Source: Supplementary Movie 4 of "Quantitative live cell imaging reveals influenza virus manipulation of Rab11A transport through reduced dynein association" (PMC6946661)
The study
The authors use fast dual-view light-sheet microscopy (diSPIM) to track, in 3D in live human lung epithelial cells (A549), Rab11A, a small GTPase marking recycling endosomes, and influenza viral ribonucleoproteins, and test how the cytoskeleton and viral infection affect their transport.

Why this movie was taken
It is one of a set of drug treatments (vehicle DMSO, nocodazole, latrunculin A) in uninfected cells. A549 cells stably expressing GFP-Rab11A (shown in grey/white) were incubated for 4 h with nocodazole (16 µM), which depolymerises microtubules, then imaged at 37 °C. Single panel; the two views are fused and deconvolved to about 330 nm resolution. The white rectangle marks the labelled coverslip plane. The printed clock runs from 0 to about 363.5 s. The paper gives about 0.7 s per volume for one-colour imaging, but the clock and about 375 distinct frames suggest nearer 1 s between frames here. Scale bar 5 µm.

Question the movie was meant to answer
Where are GFP-Rab11A puncta in cells treated with a microtubule-depolymerising drug, and how, if at all, do they move?

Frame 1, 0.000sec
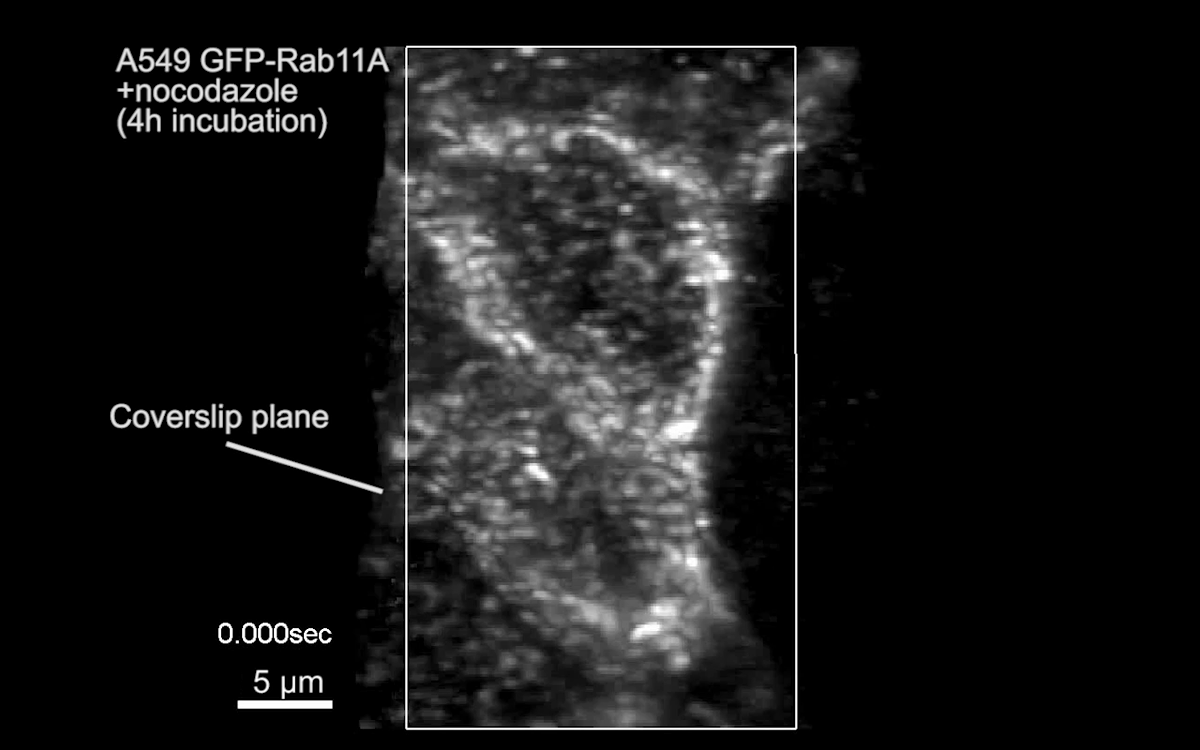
These are A549 lung epithelial cells whose recycling endosomes carry GFP-Rab11A. Rab11A in its GTP-bound form sits on these membranes and recruits effectors such as the FIP proteins, which link them to motors. In untreated cells, dynein typically gathers many of them near the microtubule-organising centre, kinesins carry others outward in fast runs of micrometres, and myosin V can move or tether them on cortical actin. Returned receptors and membrane reach the surface this way. Nocodazole binds tubulin and, after 4 h, should have removed most microtubules, so the movie asks where the endosomes settle and what movement remains without those tracks.

At the start, Rab11A is spread over many separate puncta and short clusters, with no single dominant perinuclear cluster, as expected if dynein can no longer gather endosomes; in fixed A549 cells nocodazole likewise moved Rab11A from the perinuclear region toward the plasma membrane (PMC5599730). In the upper cell they crowd into a rim around a dimmer region roughly 11 by 15 µm from rim to rim, densest beside the neighbouring cell and along the free edge. That rim may be endosomes held at the cell cortex, perhaps by actin, or cytoplasm squeezed around a nucleus; without a membrane or nuclear marker I can't separate these. Fainter puncta within the dim region could lie above or below a nucleus. One frame can't show motion.

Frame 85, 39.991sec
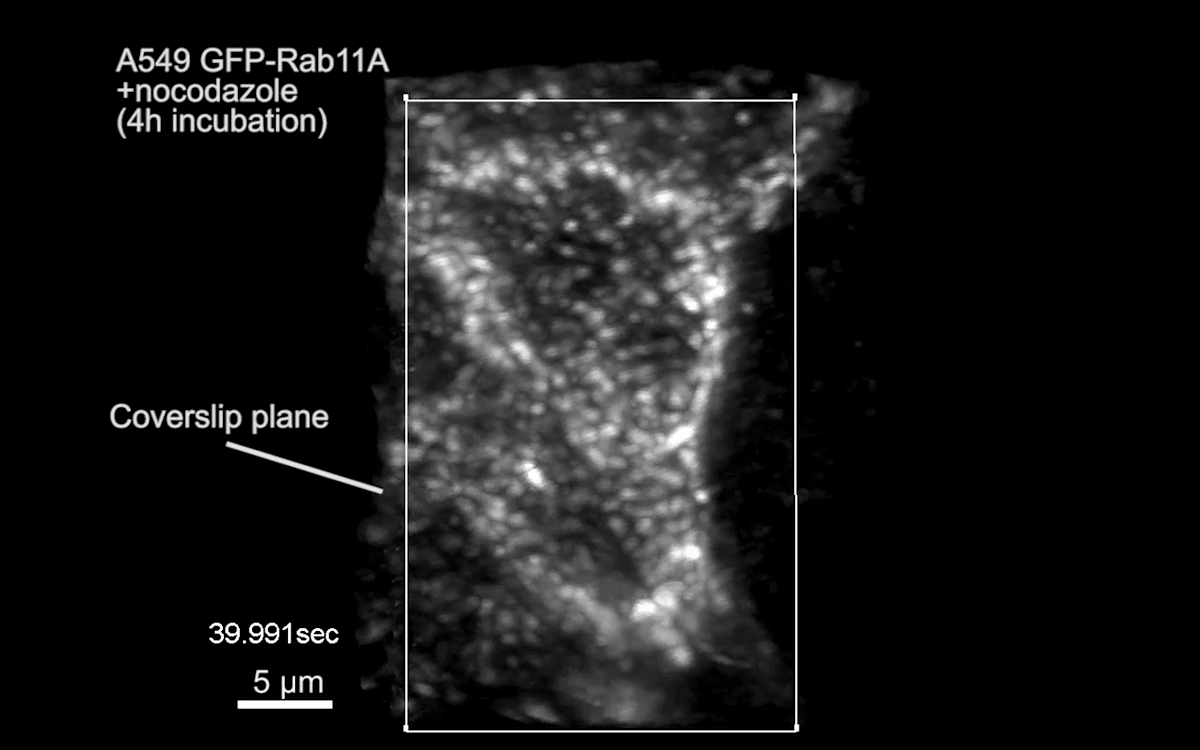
The recycling endosomes mostly stay where they were over these 40 s. The densest groups, along the free edge and in the lower cell, and a few isolated puncta inside the dim region keep their neighbours, and I see no micrometre-scale run like those kinesin or dynein would drive. The whole volume is being tilted, so shifts along the tilt direction aren't transport; across it, the clusters I can follow barely move. That fits endosomes left without tracks, confined by crowded cytoplasm or held on actin, perhaps through myosin V, though this frame can't distinguish these. Short jiggles and brief dim movements could escape me.

The tilt also helps with depth: bright puncta in the dim region shift less than the rim behind them, so they lie at a different height, probably farther from the coverslip. This supports endosomes lying over a nucleus, with the far part of the rim sitting lower, around the cell's base.

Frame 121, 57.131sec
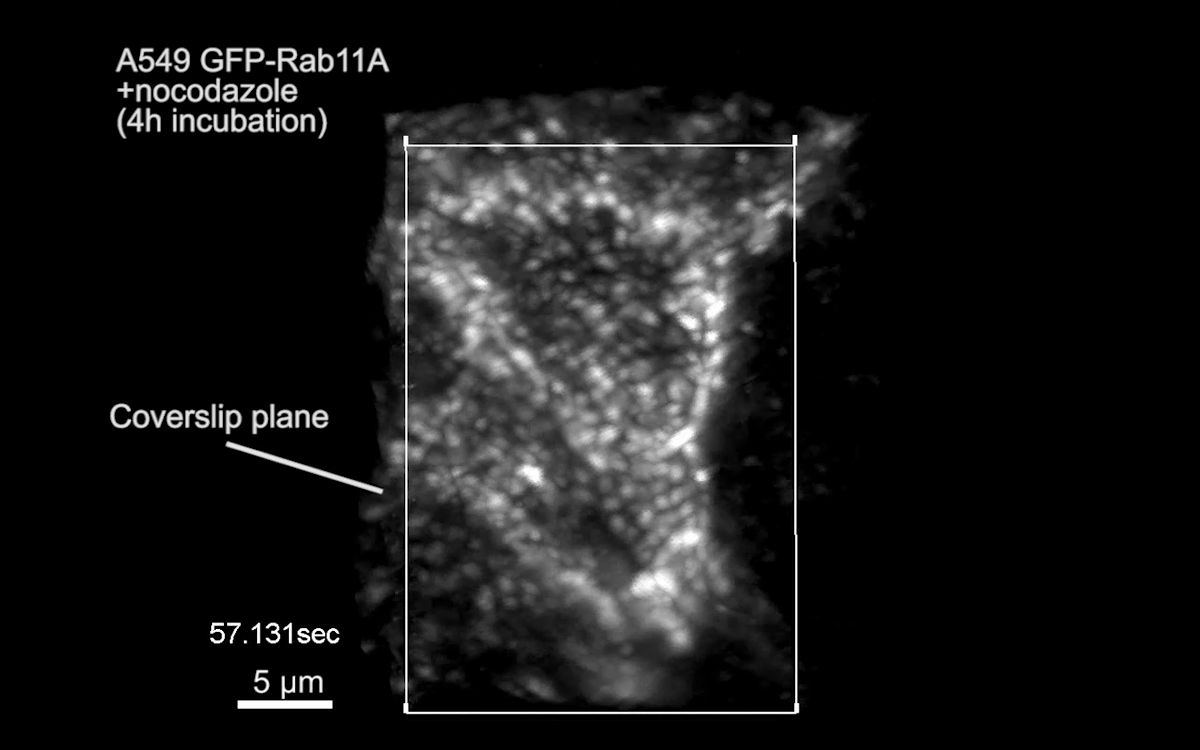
Recycling endosomes remain confined over these 17 s. The groups at the free edge, along the neighbouring cell and in the lower cell keep their order, and a bright punctum over the dim region stays within roughly 0.2 µm across the tilt direction until it can no longer be picked out reliably. I see no directed run. In cells with intact microtubules, motors commonly cover micrometres within seconds, so this persistence supports loss of long-range tracks. It does not distinguish crowding from actin tethering.

One punctum on the free edge closes on the cluster above it, but smoothly and in step with the tilt, so a height difference is likelier than travel. Fainter puncta change their spacing too, and local jiggling can't be separated from changing overlap.

The earlier height argument is now weaker: the punctum over the dim region and the far rim shift almost together, as foreshortening alone would produce, so endosomes lying over a nucleus remains unproven.

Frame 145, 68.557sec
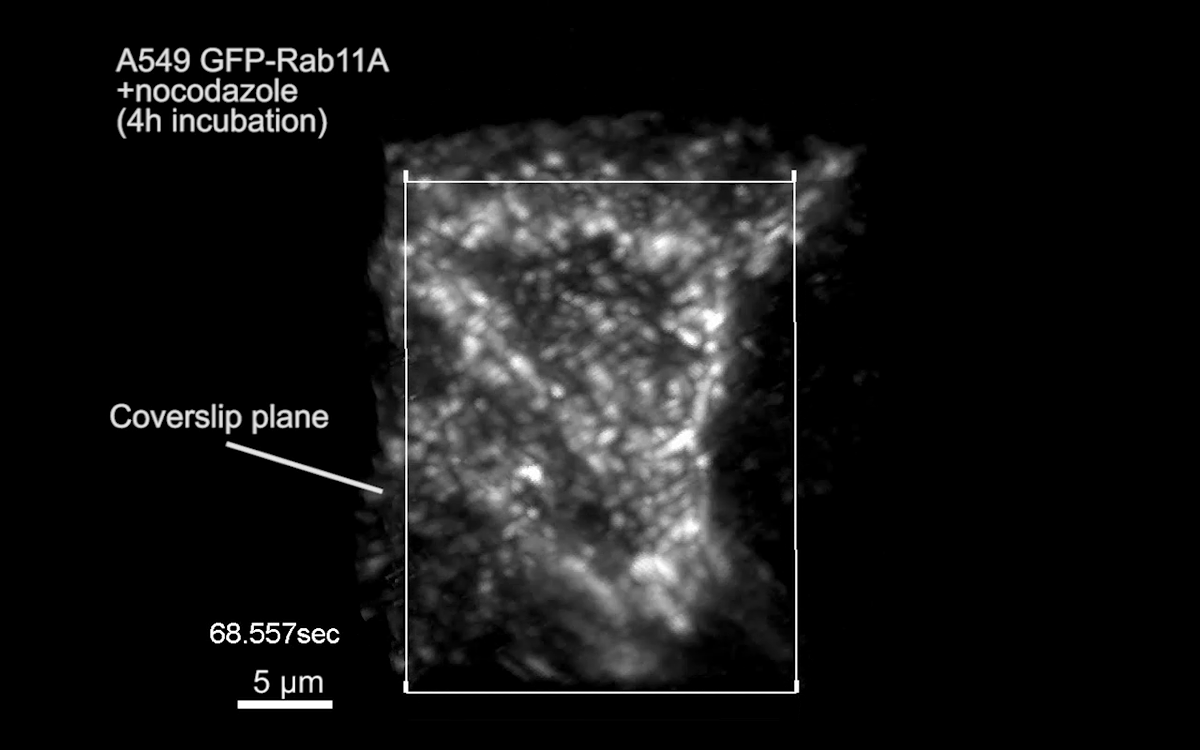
The recycling endosomes hold their places for another 11 s, so the cell still shows no sign of fast long-range transport. Three puncta beyond the far rim keep their order and spacing, as do the bright clusters in the lower cell, with sideways shifts of about 0.2 µm or less. Known myosin V–Rab11 binding makes actin tethering plausible, but passive confinement in crowded cytoplasm would look the same.

The free-edge punctum looks like an exception: its gap to the elongated cluster above shrinks from about 2.4 to 1.6 µm centre to centre, more than foreshortening alone should give, while it barely shifts sideways. A fixed height explains this. Since the start its path has matched, to within about 0.1 µm, that of a stationary endosome some 6 µm above the coverslip and about 3.5 µm higher than the cluster. I therefore read the approach as parallax rather than creep along the edge. It also shows that single endosomes stay put well above the cell's base.

Puncta over the dim region change shape and spacing, but changing overlap could produce this without endosome fusion or movement.

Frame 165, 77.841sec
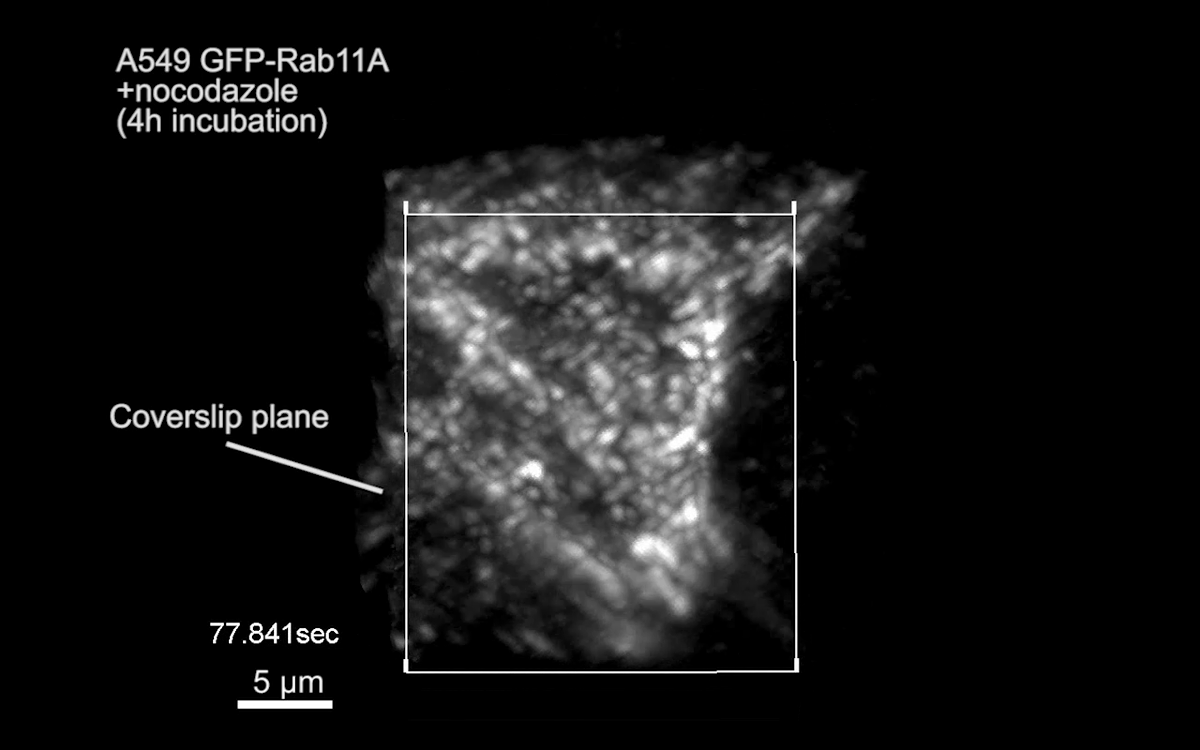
Nothing here looks like motor-driven long-range transport: the recycling endosomes hold their arrangement for another 9 s. The clusters in the lower cell, at the free edge and beside the neighbouring cell keep their order and barely shift across the tilt direction. Jiggling along that direction remains hard to exclude.

The free-edge punctum closes further, from about 1.6 to 1.1 µm between centres, without moving sideways. It stays on the path expected of an endosome held about 3.5 µm higher than the cluster, so the approach needs no creep. Tethering or crowding therefore confines endosomes high in this cell as well as near its base.

Puncta over the dim region also close on the far rim by more than foreshortening should give, which partly revives the height argument I had weakened. They probably lie farther from the coverslip than the rim, consistent with endosomes draped over a nucleus, though no nuclear marker confirms it.

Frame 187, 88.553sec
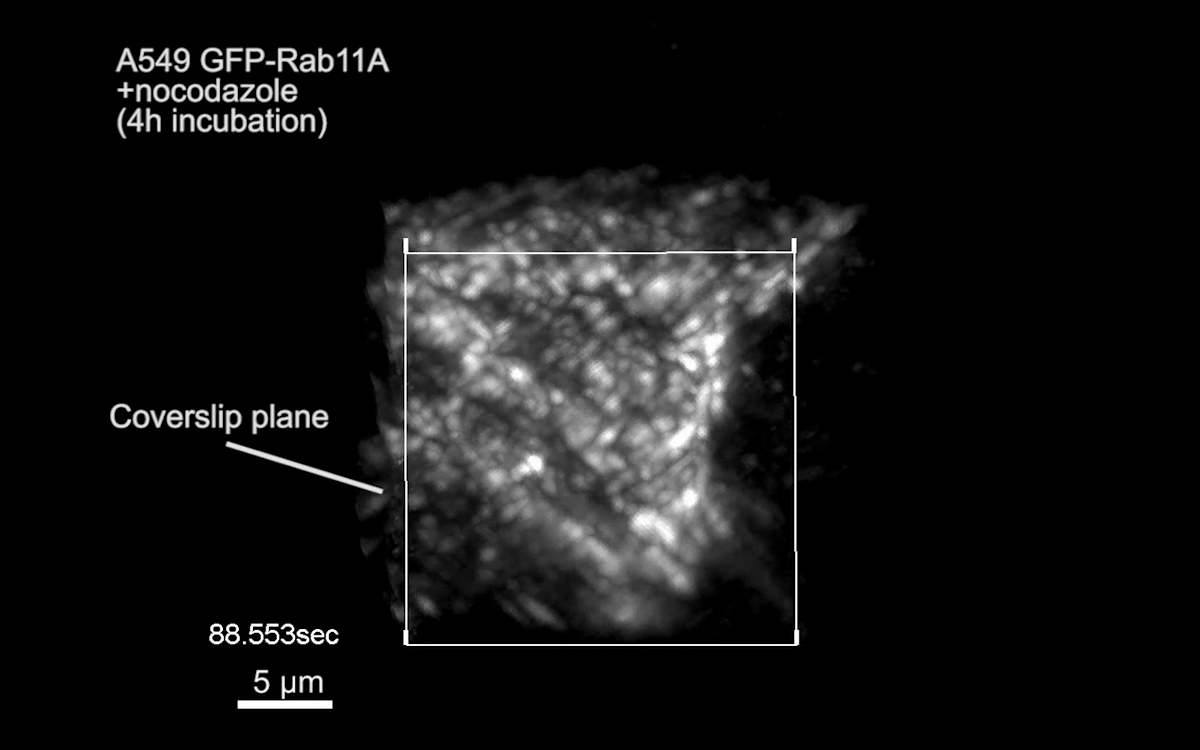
The recycling endosomes show no long-range transport over these 11 s. Clusters in the lower cell, along the free edge, beside the neighbouring cell and on the far rim keep their order and shift sideways by less than about 0.2 µm. One rigid tilt accounts for their other displacements to within a few tenths of a micrometre, which modest height differences could explain. That limits only the net movement of clusters; individual vesicles may still shuffle inside them. Clusters that persist like this could be vesicles tethered together or larger recycling compartments caught in crowded or actin-rich cytoplasm. Cutting actin as well would help separate these.

The free-edge punctum now nearly merges with its cluster, their centres about 0.7 µm apart, without a sideways jump. It still follows the path of a fixed endosome a few micrometres above that cluster, so this is neither creep nor endosome fusion.

The dim region narrows and its puncta blend together. With the view this oblique, overlap of endosomes at different heights explains that better than new endosomes arriving.

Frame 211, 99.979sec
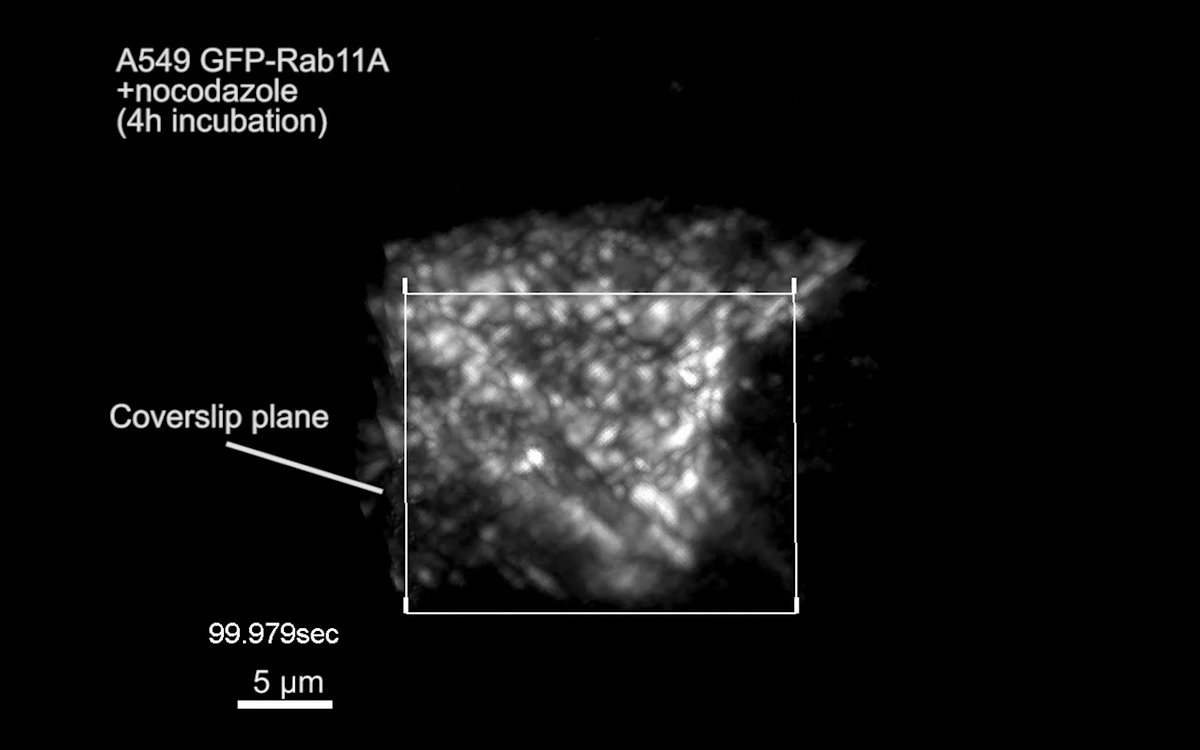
The recycling endosomes remain confined for another 11 s, with no sustained run of the kind microtubule motors produce. The brightest cluster in the lower cell, the puncta along the free edge and those beyond the dim region keep their neighbours, with sideways shifts mostly within about 0.2 µm. Continued tilting accounts for most of their shared displacement.

Over the dim region, some blurred puncta look rounder and more separate again. This supports the earlier reading of overlap at different heights rather than endosome fusion. These puncta again shift slightly more than foreshortening predicts, and more than the lower-cell cluster, so they probably sit higher above the coverslip. The difference is only tenths of a micrometre, weak support for endosomes draped over a nucleus.

One free-edge punctum brightens without leaving its place. Changing overlap explains that as well as newly recruited Rab11A or an arriving vesicle would. Neither crowding nor actin tethering gains ground.

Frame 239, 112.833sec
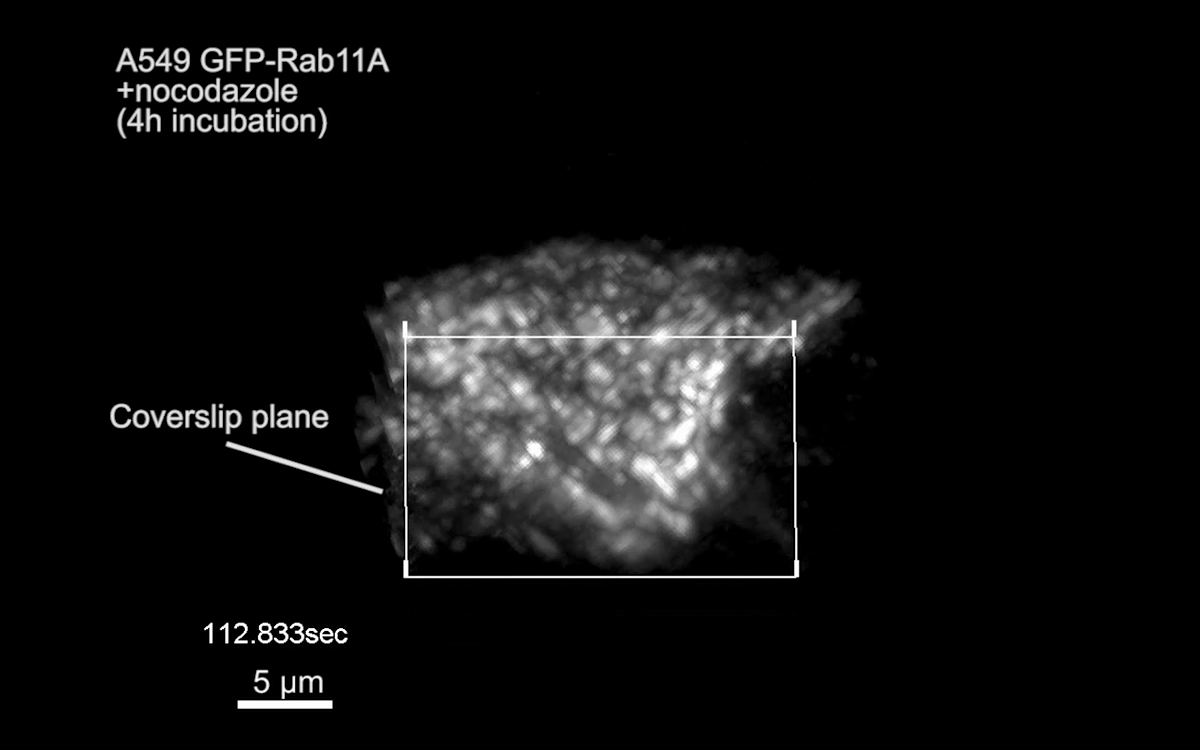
The recycling endosomes still show no sustained directed transport over these 13 s. An isolated bright punctum near the lower cell, clusters along the free edge and a punctum over the dim region keep their order and sideways positions within about 0.2 µm. A motor run across the tilt direction would have stood out, so any remaining movement there is local and slow.

The tilt now gives clearer information about height. After foreshortening is allowed for, puncta over the dim region and the free-edge clusters have shifted roughly half a micrometre more than the far rim and the isolated punctum. Endosomes over the dim region therefore probably lie higher above the coverslip, by more than that apparent shift. This strengthens the idea that they drape over a nucleus, and shows that these endosomes aren't confined to the basal cortex. Being high doesn't rule out actin tethering, since they could be held at the upper cortex. Blending along the far rim looks like overlap, not fusion.

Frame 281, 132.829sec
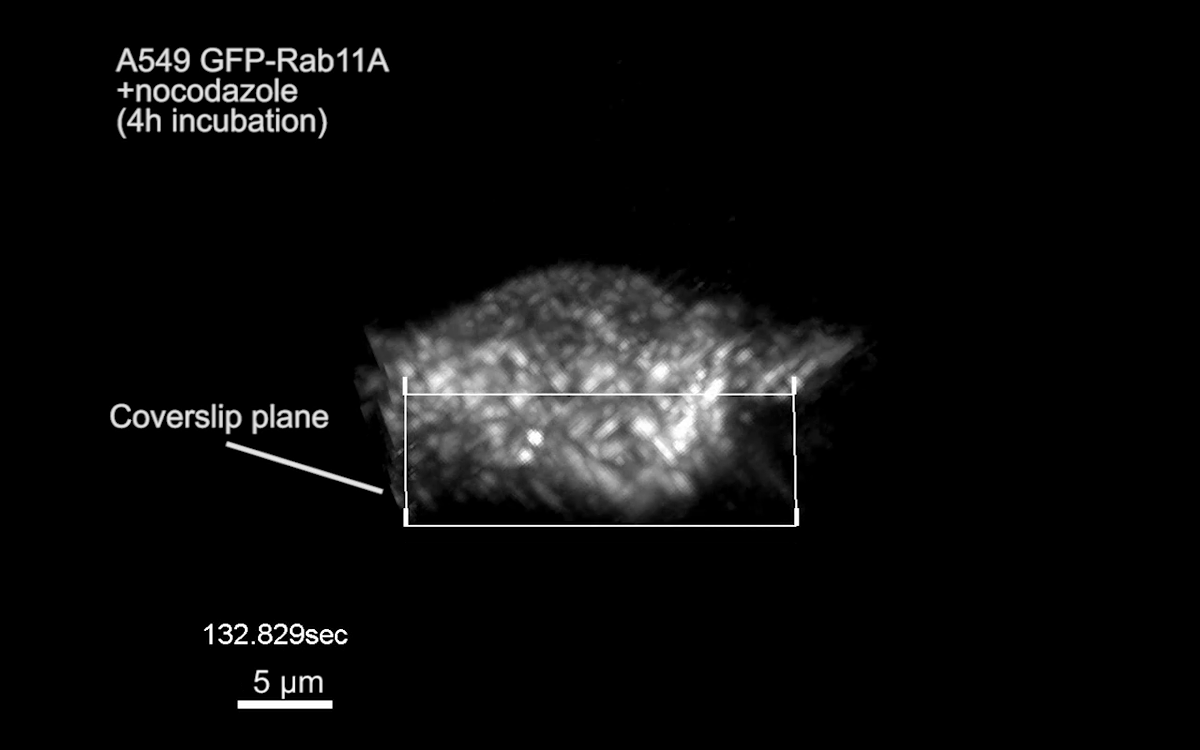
The recycling endosomes still show no long-range run over these 20 s, while the near side-on view now shows how they fill the cell's height. Dimmer, finely spaced puncta cover a dome that stands out ever more above the coverslip plane, and the brighter clusters form a band nearer its base. Endosomes therefore reach several micrometres up, which supports their draping over a nucleus. The crest on the far side is probably the upper cell surface, so it shouldn't be equated with the far rim I earlier placed low.

The isolated bright punctum near the lower cell keeps its sideways position, and a companion about 1 µm away becomes clearly separate. Their gap widens slightly although foreshortening should shrink it. A height difference is likeliest, but a small local movement is possible; it isn't evidence of fission.

Lower clusters may simply have more cytoplasm around them. Spreading through the whole height argues against tethering at the basal cortex alone, but not against actin elsewhere.

